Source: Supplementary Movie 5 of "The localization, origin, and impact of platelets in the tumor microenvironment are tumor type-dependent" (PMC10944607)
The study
The authors compare two mouse tumors, B16F1 melanoma and AT-3 mammary tumors, asking where platelets are found in them and what platelets do there, using intravital microscopy, tissue staining and mice with very low platelet counts.

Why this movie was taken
It is part of the live imaging of platelets in tumors of mice with normal platelets. A wild-type mouse, most likely bearing a B16F1 tumor implanted under the dorsal skin, is viewed through a dorsal skinfold chamber. Green is intravenously injected FITC-dextran (2,000 kDa), which marks the blood circulation; red is an injected fluorescent antibody to GPIX, a platelet surface protein. Single panel, low-magnification view. The printed clock runs from 0.000 to 4.975 s over 199 frames, about 25 ms apart. Scale bar 100 µm.

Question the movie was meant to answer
Are platelets present at the tumor site, where are they relative to the vessels, and how do they behave over time?

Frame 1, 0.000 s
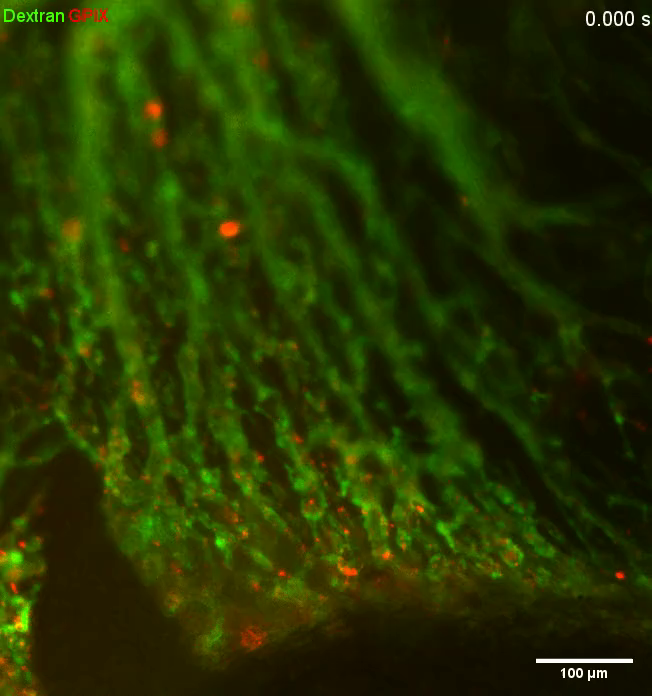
This is the blood supply of a living tumor, probably B16F1 melanoma, together with the platelets it carries. The 2,000 kDa dextran is too large to cross intact endothelium readily, so it outlines perfused lumens. Long, roughly parallel vessels, some tens of micrometres wide, branch and give way to a fine, irregular network bordering a dextran-poor region. That network resembles the disorganized microvasculature known from other tumors. The dark region could be poorly perfused tissue, pigmented tumor that absorbs light, or tissue outside the focal plane.

Platelets normally travel singly with the blood and adhere where endothelium is activated or matrix is exposed. Anti-GPIX labels them through a subunit of their von Willebrand factor receptor, whether or not they are activated. The movie asks whether they pass through, pause or stay.

Platelet signal is already present, mostly as small foci on or beside the fine vessels near the dark border, with fewer in the larger trunks. A mouse platelet is only 1–2 µm across, so the largest spots, about 20 µm, may be aggregates, blurred platelets or label taken up by phagocytes. Some rounded, dextran-bright profiles near the border could likewise be vessel loops or cells that ingested dextran. One frame cannot separate flowing from arrested platelets, or firmly place them inside the lumen.

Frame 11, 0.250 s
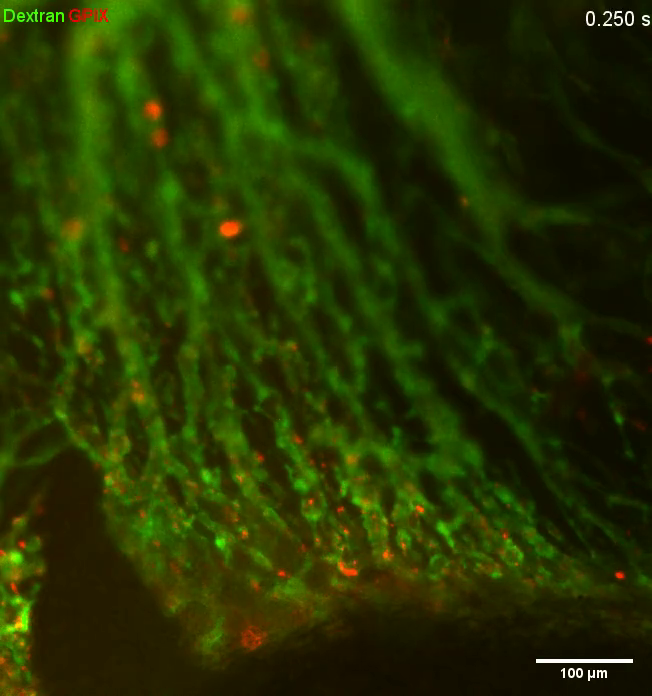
Blood is flowing through this bed and carrying platelets past a second set of platelet-labelled structures that stays put. In the fine vessels near the dark border, small platelet-labelled specks and bright and dark grains of dextran advance together, away from the border and toward the wide trunks. In one of the wider network vessels a platelet clump covers nearly 20 µm between 0.05 and 0.20 s, about 0.1 mm/s. Dextran does not stain cells, so its moving gaps are probably red cells, and this network probably drains the border region.

Against that stream, the three bright foci in the upper bed and several small ones in the network keep their sites for the full 0.25 s, when carried platelets there would have moved about 25 µm or more. Adhesion to the wall, lodging in a stalled side branch or uptake by tissue phagocytes could each explain this, and 0.25 s is too short to call it firm arrest.

At the border, an elongated focus has a curved arm that brightens without its base leaving the site. The dextran-filled vessels keep their paths and calibre.

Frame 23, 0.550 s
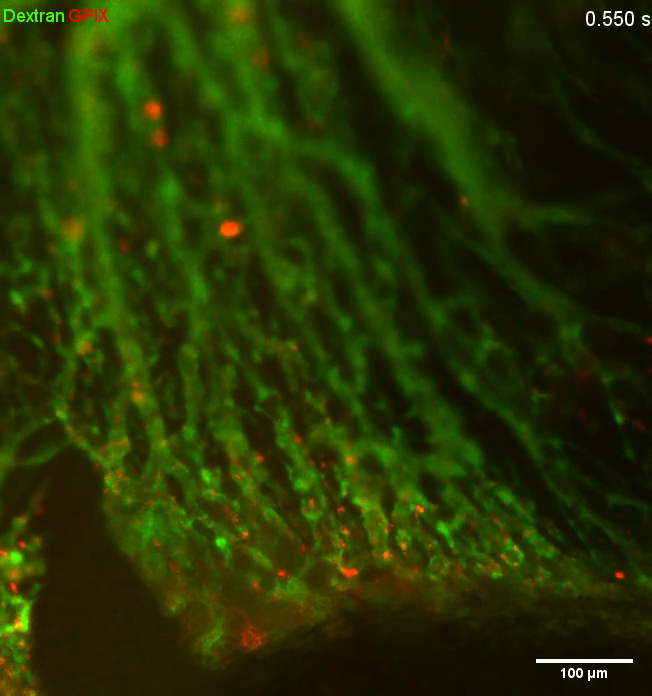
Platelets are leaving the curved arm of the border cluster and travelling on along a fine vessel, while the cluster's base stays fixed. The arm is brightest at about 0.35 s and longest near 0.425 s; its signal then moves about 20 µm further from the border, and by 0.550 s the arm is much shorter while platelet signal has gathered in the vessel beyond it. That is about 0.05–0.08 mm/s, and dextran grains move the same way along the same course. Platelets passing a lodged clump explain this better than a tethered clump bending in flow.

In a wider neighbouring vessel another group of platelets moves about 25 µm away from the border between 0.28 and 0.55 s, close to 0.1 mm/s.

The brightest platelet-labelled structures remain held, now for 0.55 s. The pair in the upper bed keeps its spacing, and the oval focus nearby stays in a dextran-poor gap between two perfused vessels. The oval focus could be platelets stuck in a vessel that dextran barely fills, or label inside a perivascular phagocyte. No vessel visibly narrows or empties, so nothing here indicates a new occlusion.

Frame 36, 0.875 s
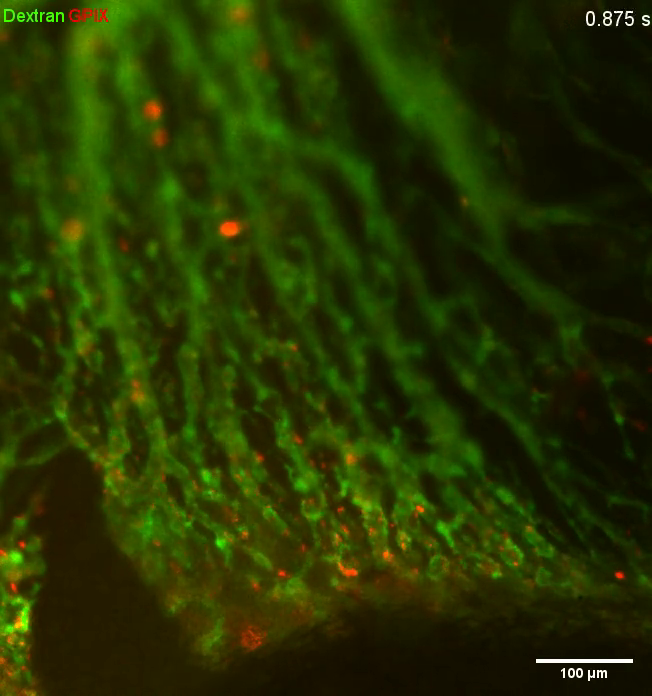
Flowing and held platelets can now be told apart by their motion. A compact platelet-labelled body runs along one arm of a looped vessel beside the dark notch: it is near the loop's lower corner at about 0.65 s, travels away from the border and is bright in the arm at 0.775–0.80 s before it fades downstream. Across the loop a single small speck creeps along a vessel edge at roughly 0.1 mm/s, so even within one small area platelets travel at different speeds. A mouse platelet is far smaller than the first body, which may be an aggregate, platelets on a leukocyte or several platelets blurred together.

The paired foci and the oval focus in the upper bed, with several small network foci, have kept their sites for 0.875 s. This fits adhesion, trapping or uptake by phagocytes and does not distinguish among them. One held focus inside a ring-shaped vessel loses about a quarter of its signal near 0.70 s without moving, perhaps as part of a small clump leaves or turns.

At the border, the cluster's arm is short until about 0.75 s and then refills along the same curve, as expected if more platelets enter that segment. Dextran continues to fill the same vessels.

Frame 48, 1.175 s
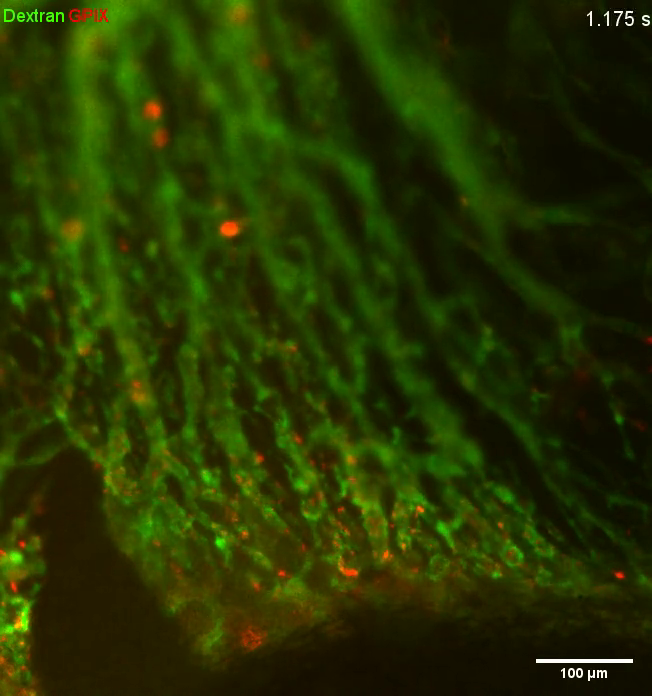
A platelet-labelled body large enough to be a small aggregate is carried through the looped vessel beside the dark notch, and its path can be followed. It enters from a side branch at about 0.925–0.95 s, becomes a compact signal about 10–15 µm across at 0.975–1.000 s, and moves on along the loop's arm, away from the border, until it blurs out near 1.050 s. It covers about 30 µm in 0.1 s, roughly 0.3 mm/s. In hamster tumor chambers red cells average 0.3–0.4 mm/s (PMC2833243), so this body travels like blood and does not stop. It could be a small aggregate, platelets riding on a leukocyte, or platelets blurred by defocus.

The loop's lower bend carries smaller platelet specks at the same time, from the corner beside the notch toward its other arm, at about 0.15 mm/s.

The held population does not join the stream: the paired foci, the oval focus and many small network foci have kept their places for 1.175 s. The border cluster's arm dims briefly near 1.05 s and is extended again by 1.10–1.175 s over the same base, as further platelet signal moves along the vessel beyond it. The dextran-filled vessels remain open.

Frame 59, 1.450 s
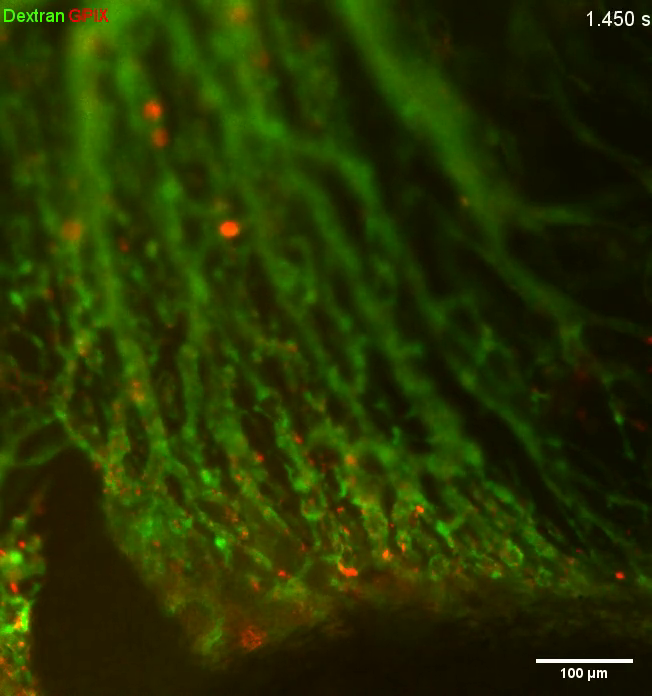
Platelets continue to drain from the fine network into the wide trunks, while a fixed set stays where it was. Speeds step up along the way: roughly 0.05 mm/s in the narrowest vessels near the border, 0.1–0.3 mm/s in wider network vessels and the loop, and about 0.5 mm/s in the trunks, all directed away from the border. A steady order from slow small vessels to fast large ones is what a draining tree should show, so these trunks are probably venules, although no vessel-type marker is present.

The trunks show few discrete platelets partly because of this: at 0.5 mm/s a platelet moves about 13 µm per frame in a thick, blurred lumen. Few visible spots there need not mean few platelets.

The paired foci and the oval focus have now kept their sites for 1.45 s, with no visible gain in size. Two smaller foci in the fine network are equally steady, each at the edge of a dextran-filled vessel, beside a dextran-poor gap. That position fits platelets stuck to the wall, but also label in perivascular phagocytes or a poorly filled side branch. The border cluster's arm is extended at first and shorter after 1.25 s, over its fixed base. The vessels show no sustained narrowing or loss of filling.

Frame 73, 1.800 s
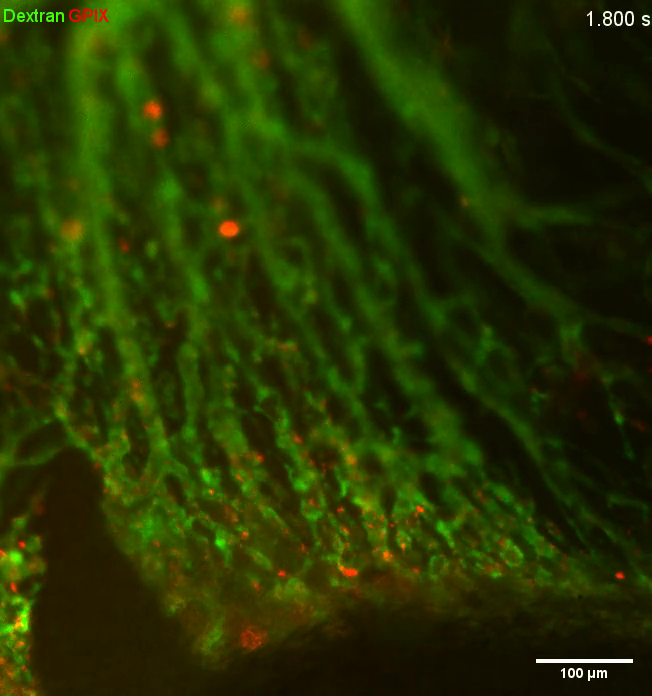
The held platelet population has now stayed put long enough to argue against rolling as well as free flow. The paired foci, the oval focus and several small network foci have kept their places for 1.8 s, so any drift of a few micrometres means no more than about 2–3 µm/s, while platelets in the vessels near them pass at tens to hundreds of micrometres per second. Platelets and leukocytes rolling on activated endothelium in other tissues usually cover tens of micrometres per second. Firm adhesion, trapping in a stalled segment and label inside a phagocyte all remain possible.

At the border cluster, the arm extends until about 1.65 s and then shortens over its fixed base. Dextran signal follows the same curve and moves along it, which supports platelets passing through a curved vessel segment rather than a free, bending tether.

Not every vessel drains away from the border. One straight vessel among the trunks carries platelet and dextran signal toward it at about 0.4 mm/s, probably a feeding arteriole, while its neighbours return blood the other way. In a wider vessel near the cluster, a fresh group of platelets starts outward at about 1.65 s. The held foci do not visibly grow, and the vessels keep their dextran filling.

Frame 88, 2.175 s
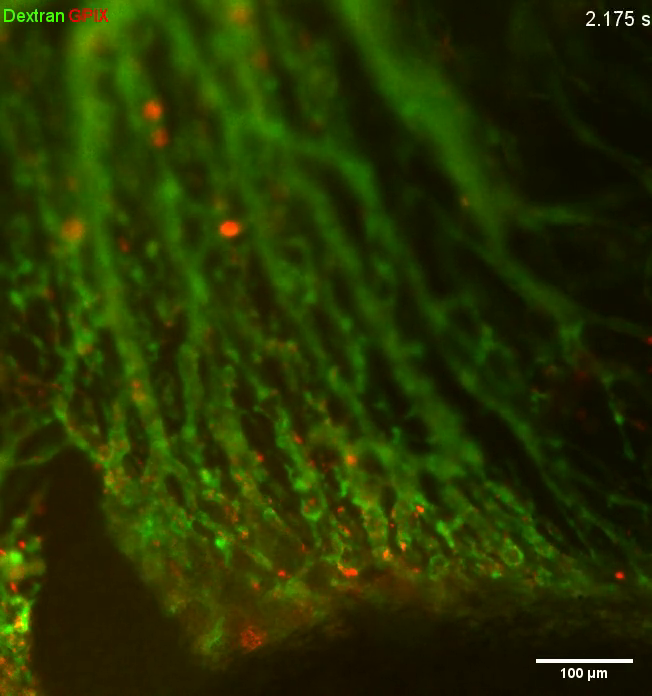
Groups of platelets pass through this bed in pulses, rather than as an even stream. In the wide network vessel next to the border cluster, platelet clumps that set out near 1.65–1.70 s spread across the lumen and move some 30 µm away from the border between 1.80 and 2.05 s, about 0.1 mm/s. Dextran-bright and dextran-poor bands advance with them, as expected if plasma, red cells and platelets travel in packets.

None of them is seen to stop on the held structures. The paired foci and the oval focus have now kept their sites for 2.175 s, so a drift of a few micrometres means no more than about 1–2 µm/s. They show no visible gain in size, but this says little about thrombosis, because platelet thrombi in other injured vessels usually build over tens of seconds to minutes.

In the fine network, a speck beside a dextran-bright vessel segment is lost soon after 1.80 s, and a focus at the edge of a neighbouring vessel stays in place but varies in brightness, probably as platelets pass it. The border cluster keeps its base, its arm still visible without lengthening. Dextran continues to fill the same vessels, so no new occlusion is evident.

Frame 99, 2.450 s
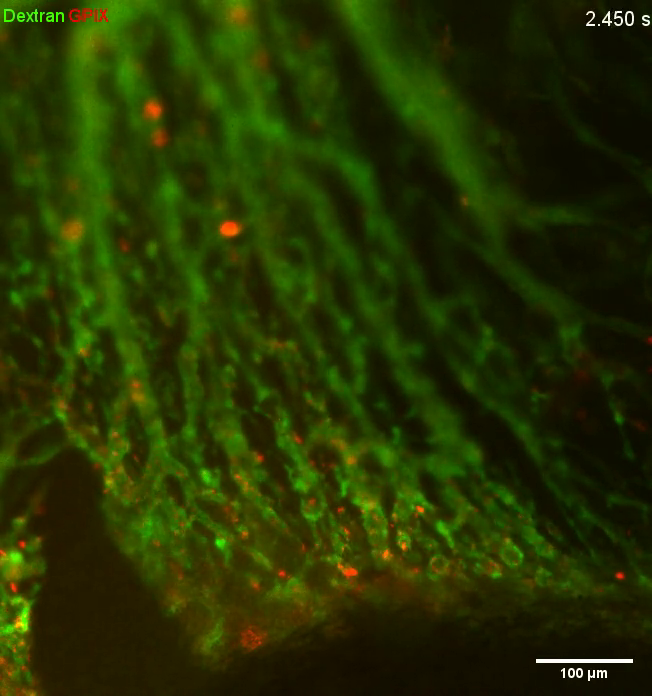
Some platelets pause at a vessel edge for a few tenths of a second, longer than free flow would allow, and then are gone. One such site, beside a dextran-poor gap in the fine network, gains platelet signal from about 2.05 s, is bright until about 2.25 s and is faint by 2.40 s; the same site was bright between about 1.0 and 1.25 s. Flow in the vessel next to it, about 0.1 mm/s, would clear a spot this size in roughly 0.1 s. Brief tethering, or several platelets arriving in succession, would fit, and one low-magnification plane cannot separate them.

Elsewhere platelets do not pause. In the looped vessel by the dark notch a group travels nearly 50 µm along one arm between 2.25 and 2.45 s, about 0.25 mm/s, away from the border.

The paired foci and the oval focus keep their sites through 2.45 s with no visible growth. The border cluster's arm is slightly brighter near 2.25–2.30 s and weakens by 2.40 s over its fixed base. The vessels keep their dextran filling and their flow, so nothing here indicates a new occlusion.

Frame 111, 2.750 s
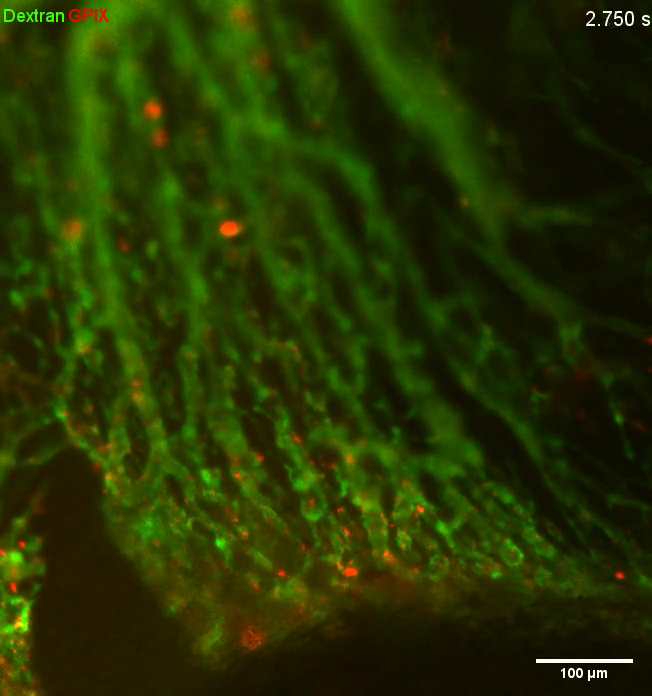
A slow train of platelets moves up one narrow vessel and closes on a platelet already held at its wall. Grainy signal strung along the lumen at 2.450 s shifts away from the border at about 0.05 mm/s, merges with the held focus between 2.60 and 2.70 s, and leaves one compact spot that is already weakening at 2.750 s. The new arrivals therefore explain the brightening without any platelet having to stick: the focus gains signal while they overlap it and loses it as they move on. Flow this slow, a tenth of that in the trunks, gives passing platelets more time near the wall, which in other vessels favours contact.

Along a nearby arched vessel, platelet signal just downstream of another held focus is bright until about 2.65 s and then clears, another packet carried past.

The paired foci and the oval focus have now held for 2.75 s without visible growth. The border cluster stays compact on the same base with a short arm, again without net gain. Dextran still fills the same vessels, so local platelet passage is not accompanied by any visible new occlusion.

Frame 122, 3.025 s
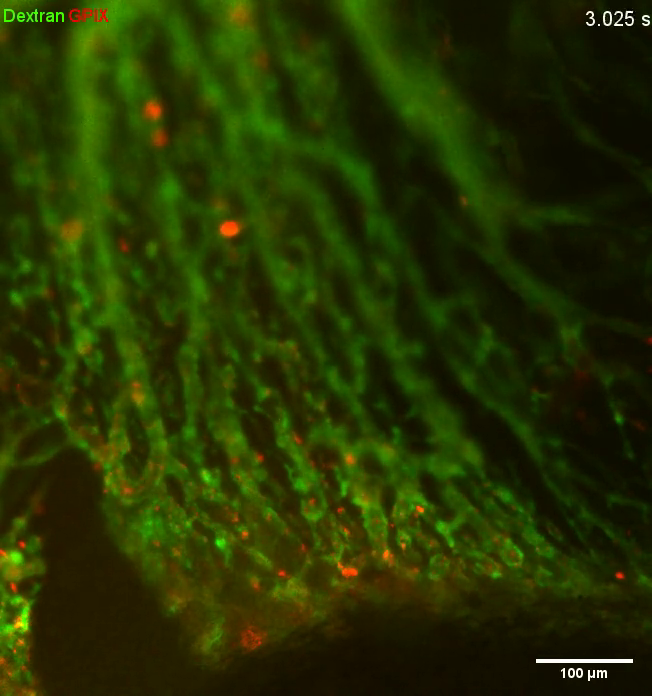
A platelet-rich packet enters the bend of the looped vessel beside the dark notch, without any change in how the loop is filled. Dextran fills the bend equally before and during the event, varying by about 1%, so the loop was open throughout and neither reperfuses nor empties. Platelet signal gathers at the loop's corner by the notch from about 2.85 s and moves into the bend at roughly 0.12 mm/s, with small specks running ahead of it up the far arm. Blood thus reaches this corner, splits, and climbs both arms of the loop toward the trunk where they rejoin. The packet moves more slowly than dextran in the same bend, which fits platelets travelling near the wall, clumped together, or both.

Downstream, where the arms meet, a small platelet cluster over the trunk keeps its site, as do the paired foci and the oval focus, now for 3.025 s. The border cluster changes little, with a short arm over the same base.

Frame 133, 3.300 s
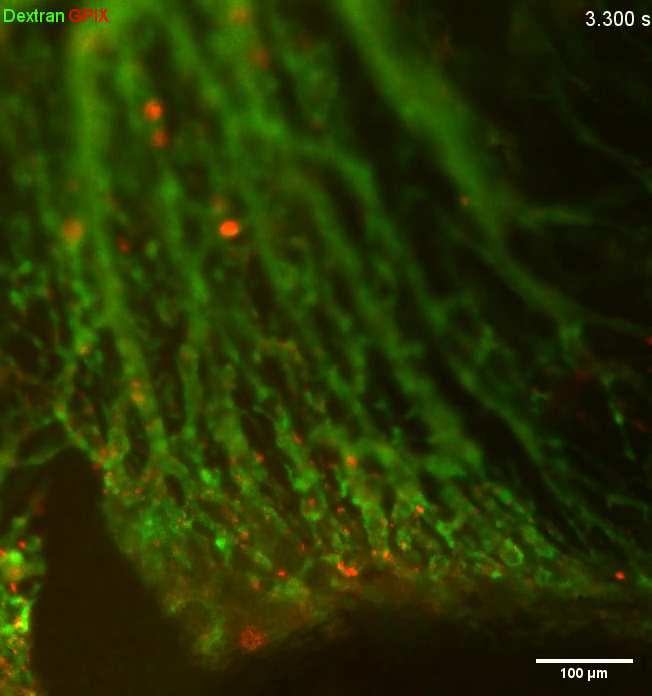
The platelet packet rounds the bend of the looped vessel and is carried up the far arm. Its bright patch moves about 35 µm along the bend between 3.03 and 3.30 s, roughly 0.13 mm/s, breaking into specks that continue away from the border. By 3.25 s the bend holds little more platelet signal than before the packet came. Dextran stays level throughout, so platelets, not plasma filling, are what changed. The packet shows that a cluster of platelets can cross this tortuous loop without lodging in it.

At the dark border, the cluster's arm begins to brighten from about 3.20 s over its fixed base, as fresh platelet signal enters that curved segment. In the wide vessel beside it a platelet clump moves about 20 µm outward over the interval, near 0.1 mm/s.

The paired foci and the oval focus have now held for 3.3 s, limiting any drift to about 1 µm/s, and show no growth. Elsewhere the vessels keep their dextran filling and flow.

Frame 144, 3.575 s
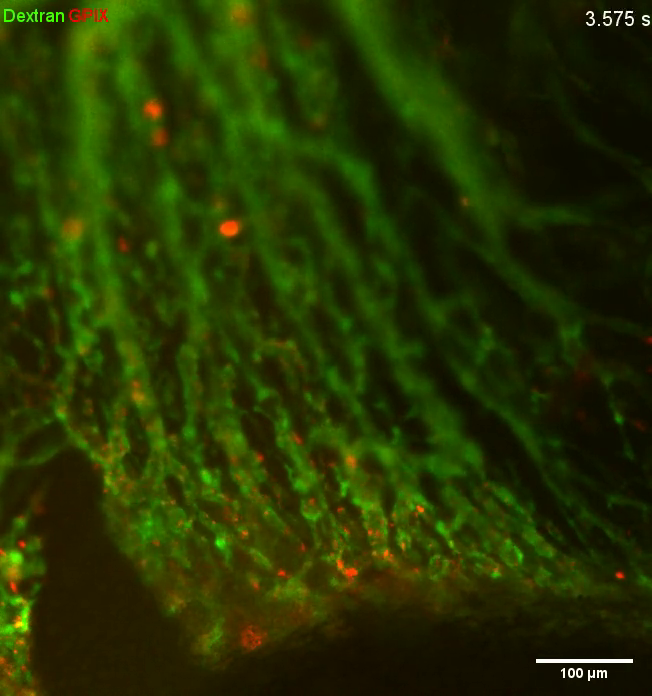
The curved segment at the border cluster stays loaded with platelets for the whole interval, the longest sustained brightening it has shown. From 3.30 to 3.575 s the arm remains bright over its fixed base, with only a slight dip near 3.50 s. Specks beyond its tip continue outward along the same fine vessel at about 0.05 mm/s. Platelets are probably entering the segment about as fast as they leave it, or queueing in slow flow behind the lodged clump. The dip is too small and too isolated to show a heartbeat rhythm, and the surrounding tissue does not move with it.

A held focus on the arched vessel is also bright between about 3.50 and 3.60 s, with platelet signal lying just upstream of it. In the looped vessel the last of the packet leaves the bend and climbs the far arm at about 0.12 mm/s.

The paired foci and oval focus have now held for 3.575 s without visible growth. The vessels keep their dextran filling and flow, so this loading at the border comes without any visible new occlusion.

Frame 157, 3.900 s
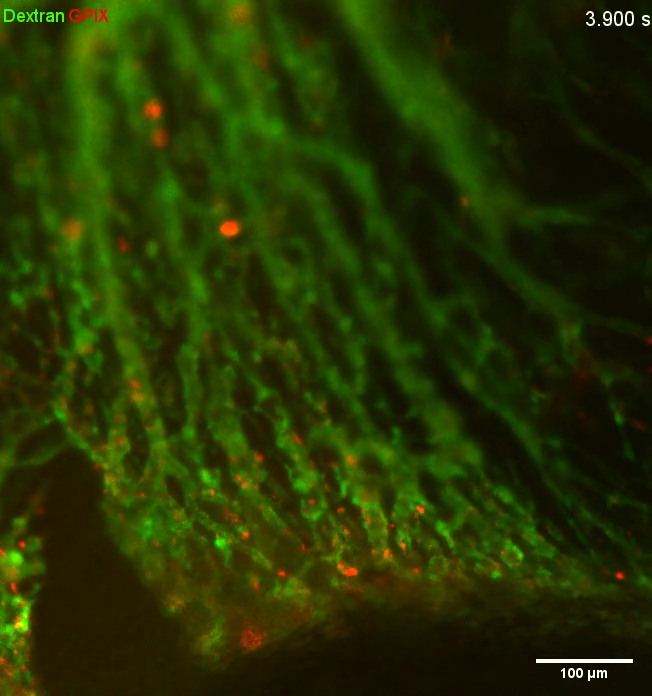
The platelets that filled the border cluster's arm now move off along the vessel beyond it. The arm fades from about 3.60 s and is short again by 3.80 s, while signal in the fine vessel past its tip rises and peaks near 3.90 s. The base stays fixed, so the segment has emptied downstream instead of shedding its lodged clump.

Other sites in the network vary independently. A held focus on the arched vessel weakens after about 3.625 s without leaving its place, as the platelet signal just upstream of it also clears. In the narrow vessels toward the dark notch, specks advance away from the border at about 0.05 mm/s. Neighbouring foci do not all dim or brighten together, so a uniform focus shift is an unlikely sole cause; uneven delivery of platelets to separate vessels fits better.

The paired foci and oval focus have now held for 3.9 s without visible growth. The dextran-filled vessels remain open and flowing, so these local changes in platelet signal still accompany no evident occlusion.

